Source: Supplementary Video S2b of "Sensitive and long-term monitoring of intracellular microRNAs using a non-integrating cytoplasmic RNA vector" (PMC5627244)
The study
The authors build a fluorescent microRNA sensor carried by a replication-defective, persistent Sendai virus vector that stays in the cytoplasm, and test it in cultured stem cells, fibroblasts and cells undergoing reprogramming.

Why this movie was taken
It is the reference channel of a two-channel time-lapse. Mouse embryonic fibroblasts were co-infected with a vector carrying ASCL1, BRN2, MYT1L and NEUROD1, factors used to convert fibroblasts directly into neurons, and with the sensor SeVdp-124T. The sensor encodes EGFP with four miR-124 target sites (filmed separately, Video S2a) and Keima-Red (KR) without those sites, as an internal reference for infected cells. Only KR is shown here (red), in a single panel. A scrambled-target sensor was filmed as a control in other videos. Widefield fluorescence, 54 frames; the printed clock runs from 0 to about 5 days 19.5 h (roughly 2.6 h per frame if evenly spaced). The delay between infection and clock zero is not stated. Scale bar 100 µm.

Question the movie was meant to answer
How do the KR signal and the shapes of the KR-labelled cells behave over the days of filming, for comparison with the EGFP channel?

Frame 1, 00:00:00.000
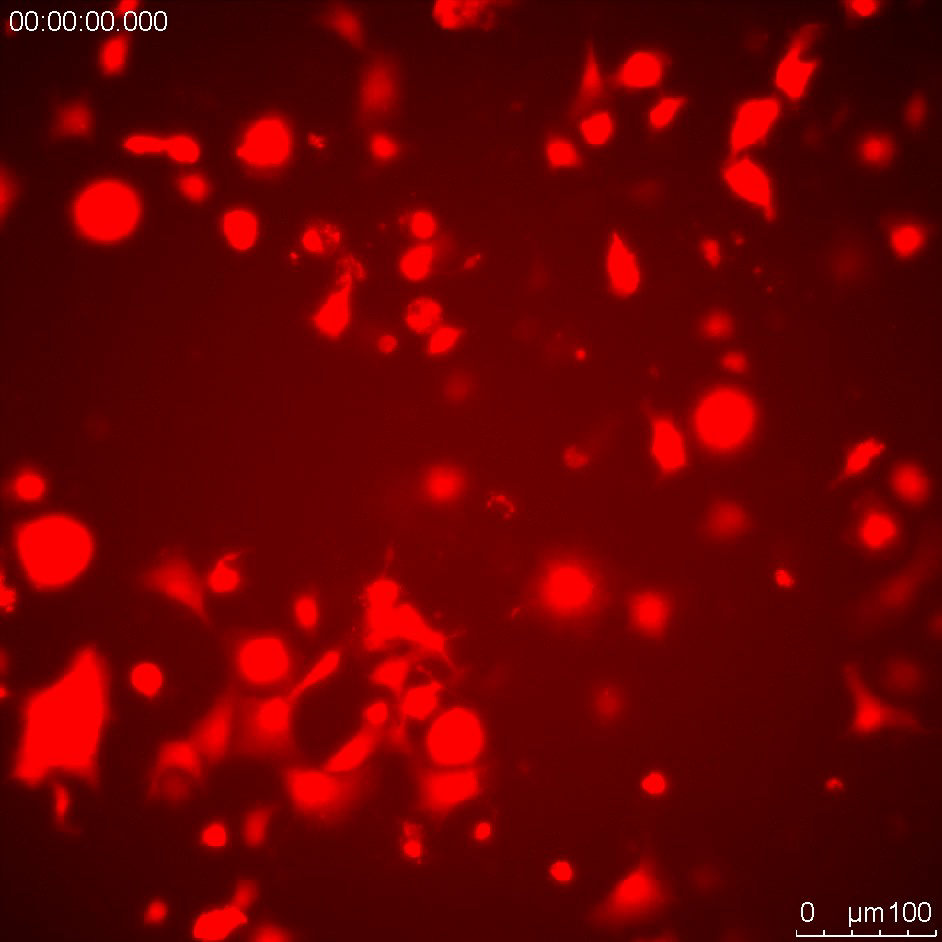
These mouse embryonic fibroblasts carry two Sendai vectors that never enter the nucleus: the viral polymerase copies the RNA genomes and transcribes their genes in the cytoplasm. One vector supplies ASCL1, BRN2, MYT1L and NEUROD1, which enter the nucleus and can push fibroblasts toward a neuronal programme. The other makes EGFP and Keima-Red (KR). If converting cells begin to make miR-124, a neuron-enriched microRNA, Argonaute complexes guided by it should silence the EGFP message but spare KR. KR therefore reports that the sensor vector is present and expressed, not that a cell has become a neuron.

At clock zero the sensor is already active in many cells, so infection came well before filming. Cell bodies are mixed: some are angular, spindle-shaped or three-cornered, as in spread fibroblasts, while many are rounded, from about 20 to over 45 µm across. Rounding could mean weak attachment, division, or stress and death; the speckled, fragmented bodies are probably dying cells or their debris. Blurred cells probably sit above the focal plane, loosely attached. A few cells have short tapered extensions, but none shows a long, thin neurite. The brightest cells look saturated, so their KR levels cannot be ranked.

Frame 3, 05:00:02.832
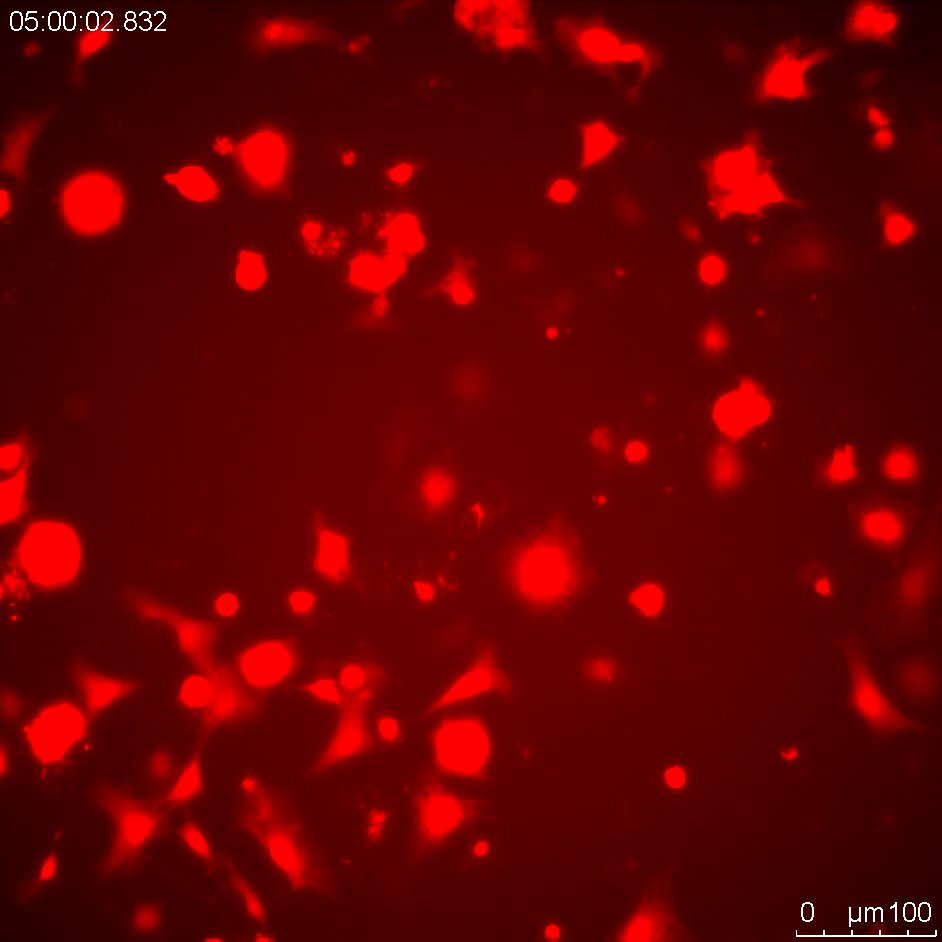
Over these 5 h the fibroblasts mainly remodel their adhesions and move, with no lasting neuronal shape. Toward the left edge, a spread cell more than 90 µm long narrows to a smooth oval and then contracts to a compact body about 45 µm across. It keeps its KR but leaves small bright specks at its rim, probably retraction remnants or blebs. Actomyosin pulling against weakening adhesions would do this, through stress, early death or reversible detachment.

Several large round cells stay round throughout, which argues against ordinary mitosis, usually about an hour in fibroblasts; loose attachment, arrest or enlarged multinucleate cells fit better. The crowded lower group loosens into separate wedge- and spindle-shaped cells, as migrating fibroblasts do. One bright cluster there briefly sends out two thin, curved strands of about 75 µm, then gives way to small bodies and specks by 5 h, so the strands may have been drawn out as the cluster dispersed or began to die. Elsewhere, neighbours gather into ragged clumps. Most cells keep their KR, but a stable protein would linger over 5 h even if transcription stopped, so this alone cannot show continuing expression.

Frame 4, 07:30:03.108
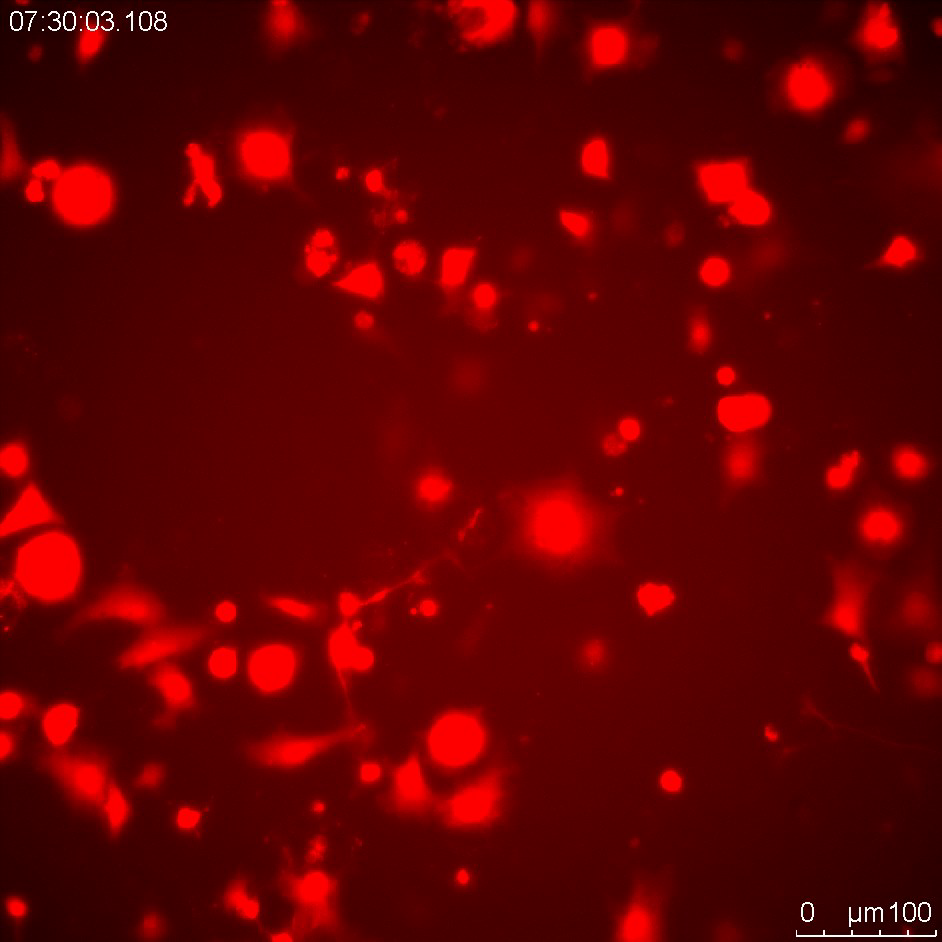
One faint, forked process now looks like a genuine neurite, while other thin strands are harder to read. At lower right, a shaft entering from the field edge splits into two arms, each ending in a small flared tip like a growth cone; nothing was visible there 2.5 h earlier, and its cell body must lie out of view. In the lower-left group, a small body sends a beaded strand of about 60 µm toward the centre, with broken segments beyond it. A larger cell just below has a fine strand of about 45 µm reaching the tip of a spindle-shaped neighbour. These last two could be tethers drawn out as cell bodies move, or early neurites. Speed does not decide it: about 20 µm/h is ordinary for a growing axon in culture (PMC4061854). KR cannot separate these, since it reports the vector rather than identity.

Elsewhere, fibroblasts keep losing and remaking adhesions: a star-shaped cell at upper right rounds up, while other cells lie newly elongated. An oval cell at upper left is replaced by a lobed, broken outline, and nearby bodies contain KR-poor pockets, suggesting blebbing, vacuolation or death. The largest round cells persist, now for 7.5 h.

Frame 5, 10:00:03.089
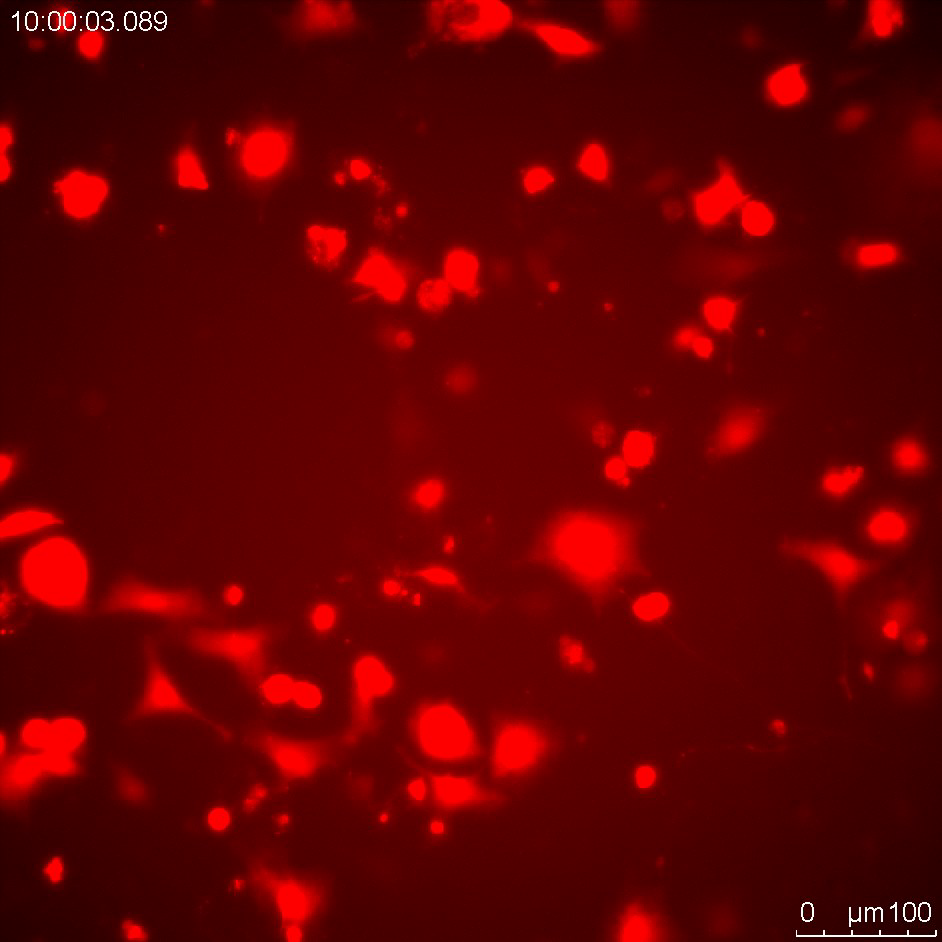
At lower right, the forked process grows like a neurite while most cells keep switching between rounded and spread states. Its upper arm advances about 110 µm, reaching a small round cell, and its lower arm about 75 µm. The two tips move ahead on separate paths at roughly 30-45 µm/h, within the range reported for axon elongation (PMC3823856) and not explained by one cell body dragging a tether.

Other thin processes are instead rebuilt or lost. The 60 µm beaded strand is gone, with a short spindle-shaped body and small fragments near its former path. The fine link to the spindle neighbour is now a thick tail behind a rounded body, which favours tethers and trailing edges there. One lower-left cell becomes three-cornered with a tapering arm of about 40 µm, and a cell at the right spreads similarly; fibroblasts also make such shapes.

At upper left, a smooth round cell about 44 µm across becomes smaller and lobed, probably blebbing or beginning to reattach. The nearby broken outline is replaced by a compact three-cornered cell; if it is the same cell, my earlier suggestion of death was wrong. A touching round pair replaces separate round cells in the lower group; division or aggregation could explain it. KR persists widely.

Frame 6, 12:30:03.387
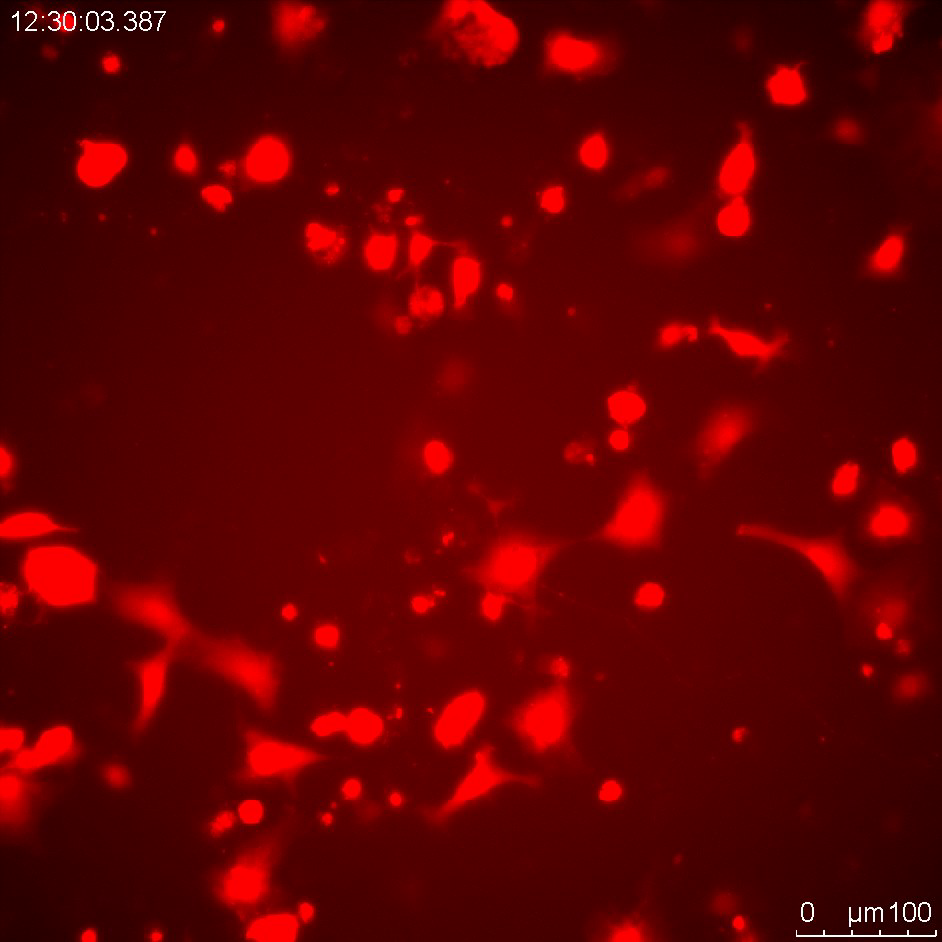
The fibroblasts shift toward spreading and polarising, one pair looks like recent division, and the neurite at lower right keeps advancing. Near the centre, a large, blurred cell is replaced by two spread cells about 95 µm apart, lying on either side of its former position and joined by a fine thread. A daughter pair still linked by an intercellular bridge fits, but two overlapping cells separating would look the same, and the split itself falls between frames.

The neurite's upper arm gains another 75 µm or so toward this pair, and its faint, interrupted shaft can be followed for nearly 300 µm. Its lower arm has gone, so it may have pruned one branch while extending the other.

At the right, a spread cell's arm lengthens from roughly 35 to 65 µm while its body moves much less; a fibroblast's leading process can do this too. Nearby, a round cell gives way to a branched spindle, probably by reattaching, and a large round cell in the lower group becomes oval, so rounding is often reversible. The lower-left three-cornered cell loses its long arm, however, and small fragments persist. KR remains in cells of every shape.

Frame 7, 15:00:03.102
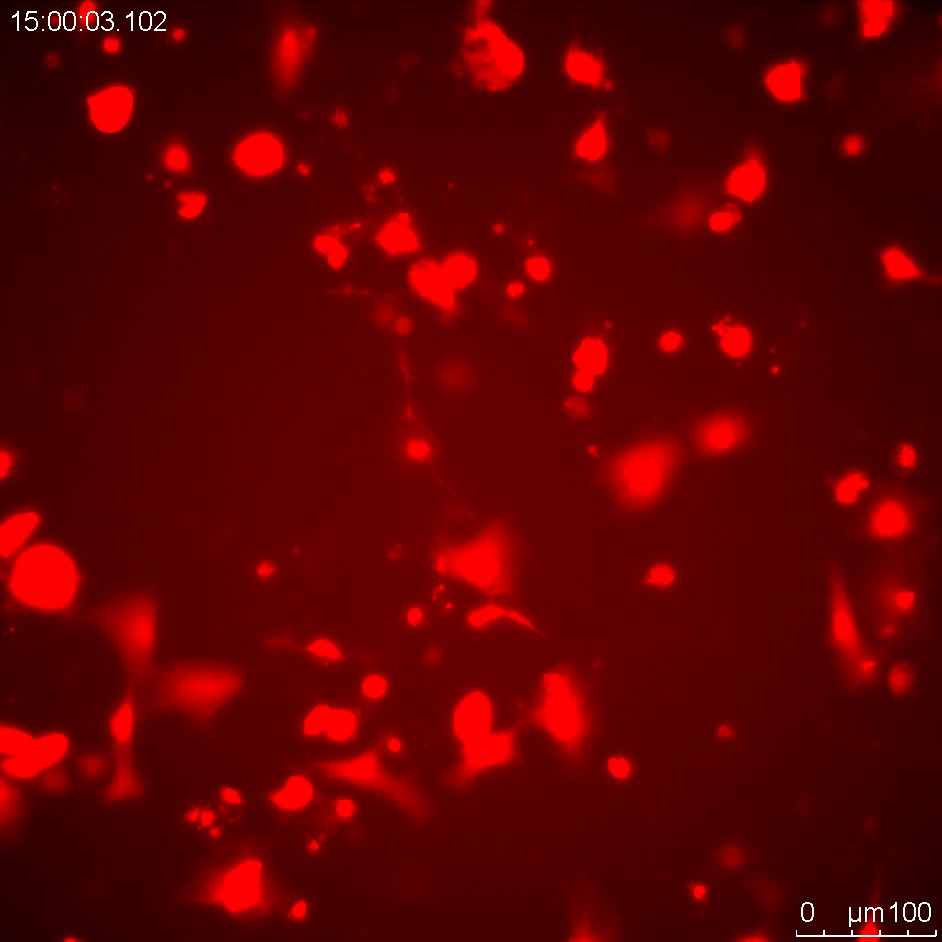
The fibroblasts keep cycling between spread and rounded states, and two earlier extensions fail. The arm on the spread cell at the right has gone. Its cell is now probably the nearby spindle, about 85 µm long, so the arm fits a fibroblast's reversible leading process better than an axon. Close by, the branched spindle gives way to a round body with specks at its rim, probably having retracted again. The long neurite at lower right is reduced to a few faint pieces, probably through degeneration or retraction, although leaving the focal plane would look similar.

A new neurite candidate appears above the centre. A small round cell now lies along a faint, beaded strand running about 60-70 µm in each of two opposite directions. That body shifted only about 15 µm, so its own movement cannot have drawn out both arms. Growth at 25-30 µm/h could do it, but tethers left by other cells, or fibres newly in focus, remain possible. Two other small bodies now carry short tapered tails.

The possible daughter pair moves from about 100 to 135 µm apart and its thread is no longer visible, which fits either abscission or simple migration. KR persists.

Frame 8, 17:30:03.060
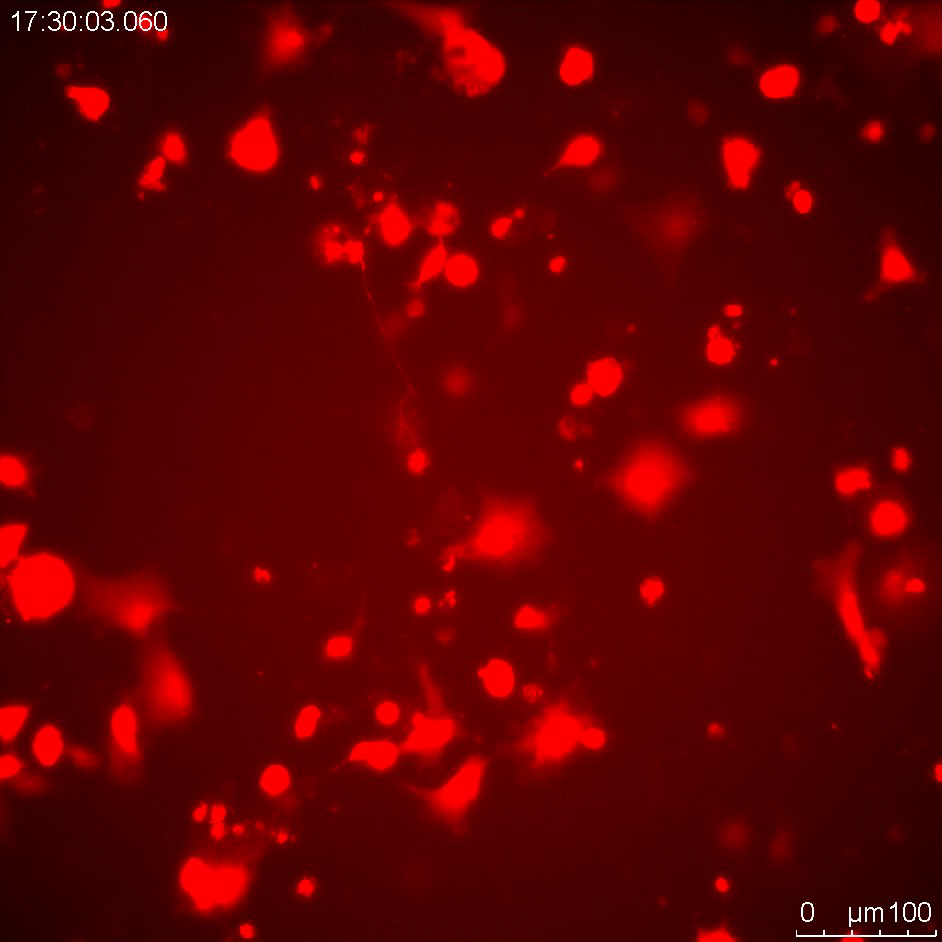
A neurite candidate has changed course, which suggests that thin processes can stay attached even as their routes shift. Above the centre, a continuous strand now runs about 145 µm from a fragmented clump to the small body seen earlier, ending there in a frayed, fan-like patch. The body moved only about 8 µm, while its opposite arm has mostly faded. A growing process with a growth-cone-like tip is possible, but a tether reattached to the clump, or one newly in focus, would look the same.

In the lower group, fibroblasts keep repolarising: a small cell's tail switches from one side to another, and a curved cell loses its tail of about 35 µm, so these extensions are not committed axons. The possible daughters come back from about 135 to 110 µm apart, showing that their distance reflects migration and cannot settle whether they divided. A large round cell at upper left gains a pointed end, while the largest at the left edge stays round. The KR signal persists in most cells.

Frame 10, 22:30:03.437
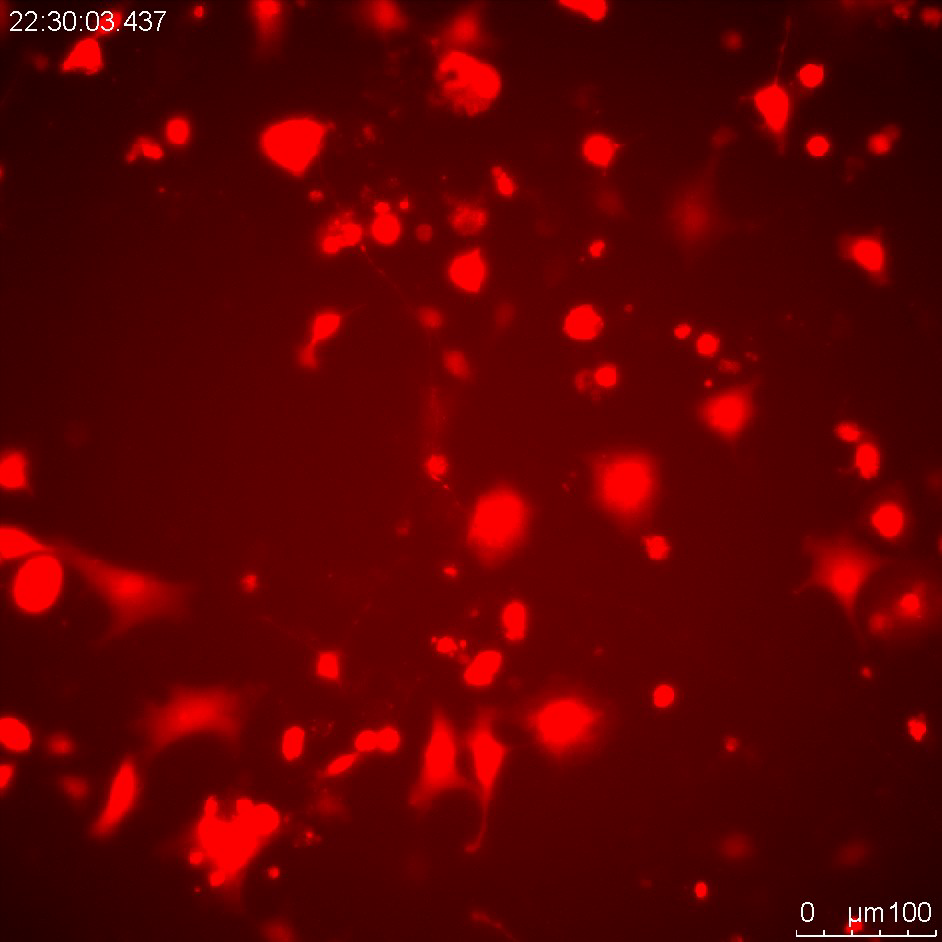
Fibroblasts are repolarising widely, and one gives a new neurite-like candidate. At upper right, a blocky cell first puts out several short points, then becomes bipolar with a thin process of about 50 µm. Its body moved only about 10 µm during that last step, so outward growth near 20 µm/h fits better than a tether drawn out by the body, although fibroblasts can look bipolar too.

In the lower group, crowded bodies resolve into two parallel spindles, one with a curved tail of about 60 µm. Its tip lies beyond the cell's probable earlier edge, so retraction alone may not explain it. Below them, the flared end of another process has just entered at the lower field edge. At the right, the spindle respreads into a star, probably by forming new adhesions on several sides.

The 145 µm strand survives but shifts sideways, then its lower half mostly fades, which suggests a loosely anchored fibre. Lower left, a round cell and small bodies join a lobed clump; saturated KR hides whether they merely adhere or fuse. The largest round cell shrinks to an oval, and the KR signal persists in most cells.

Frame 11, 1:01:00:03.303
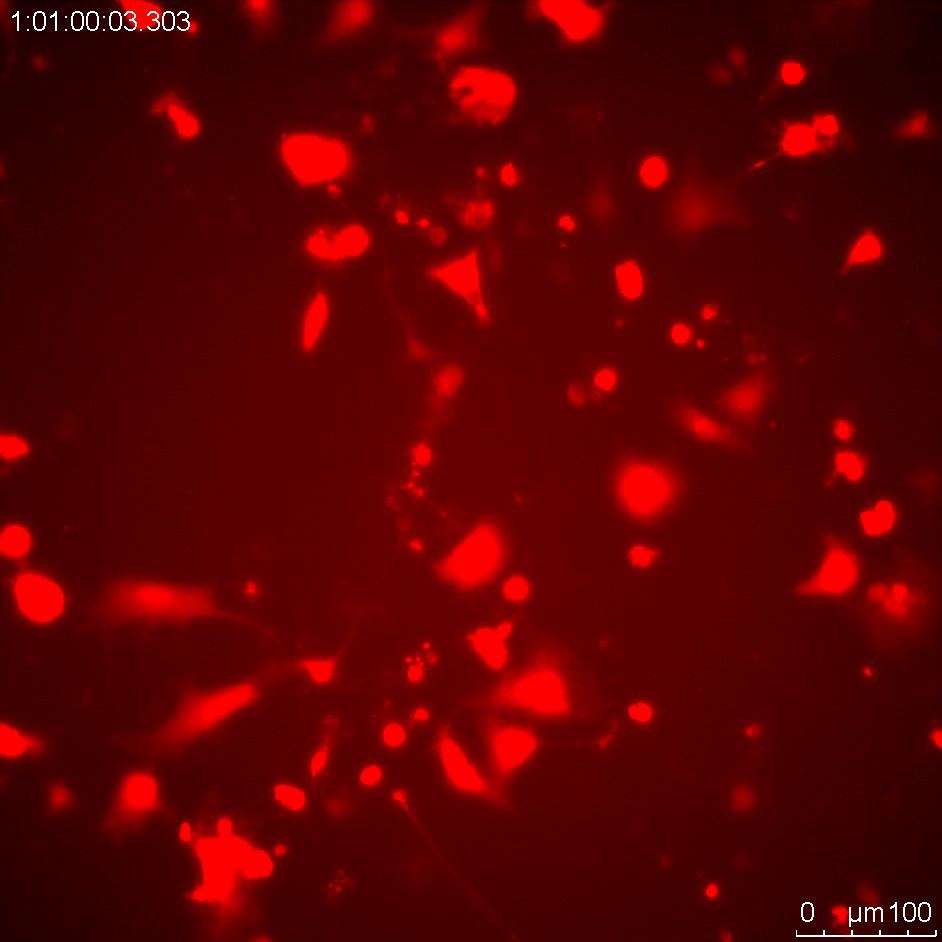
The fibroblasts remain highly plastic, and both of the last neurite-like candidates fail to persist, but a third process now grows in. At upper right, the bipolar cell contracts to a rounded body beside a small round cell; its 50 µm process is gone and a shorter one points the other way. In the lower group, the 60 µm curved tail is withdrawn as its probable owner becomes compact, while the large blurred cell beside it spreads. These reversals fit actomyosin-driven repolarisation better than axon commitment.

The process that had just shown at the lower edge advances about 100 µm toward the lower group and ends in a small tapered bulb, probably its growth cone. Its free end leads into the field, so its cell body lies out of view. About 40 µm/h is fast but within the 1-50 µm/h reported for axon elongation (PMC3823856), and a straight, tip-led advance fits growth better than a tether. More stable still is the small cell left of this group, whose faint threads persist while its body barely shifts and becomes three-cornered.

At the right, one bright cell is replaced by two dimmer, adjacent ones. Division would share out its KR, but separating overlapped cells would look similar. KR-labelled cells remain widespread.

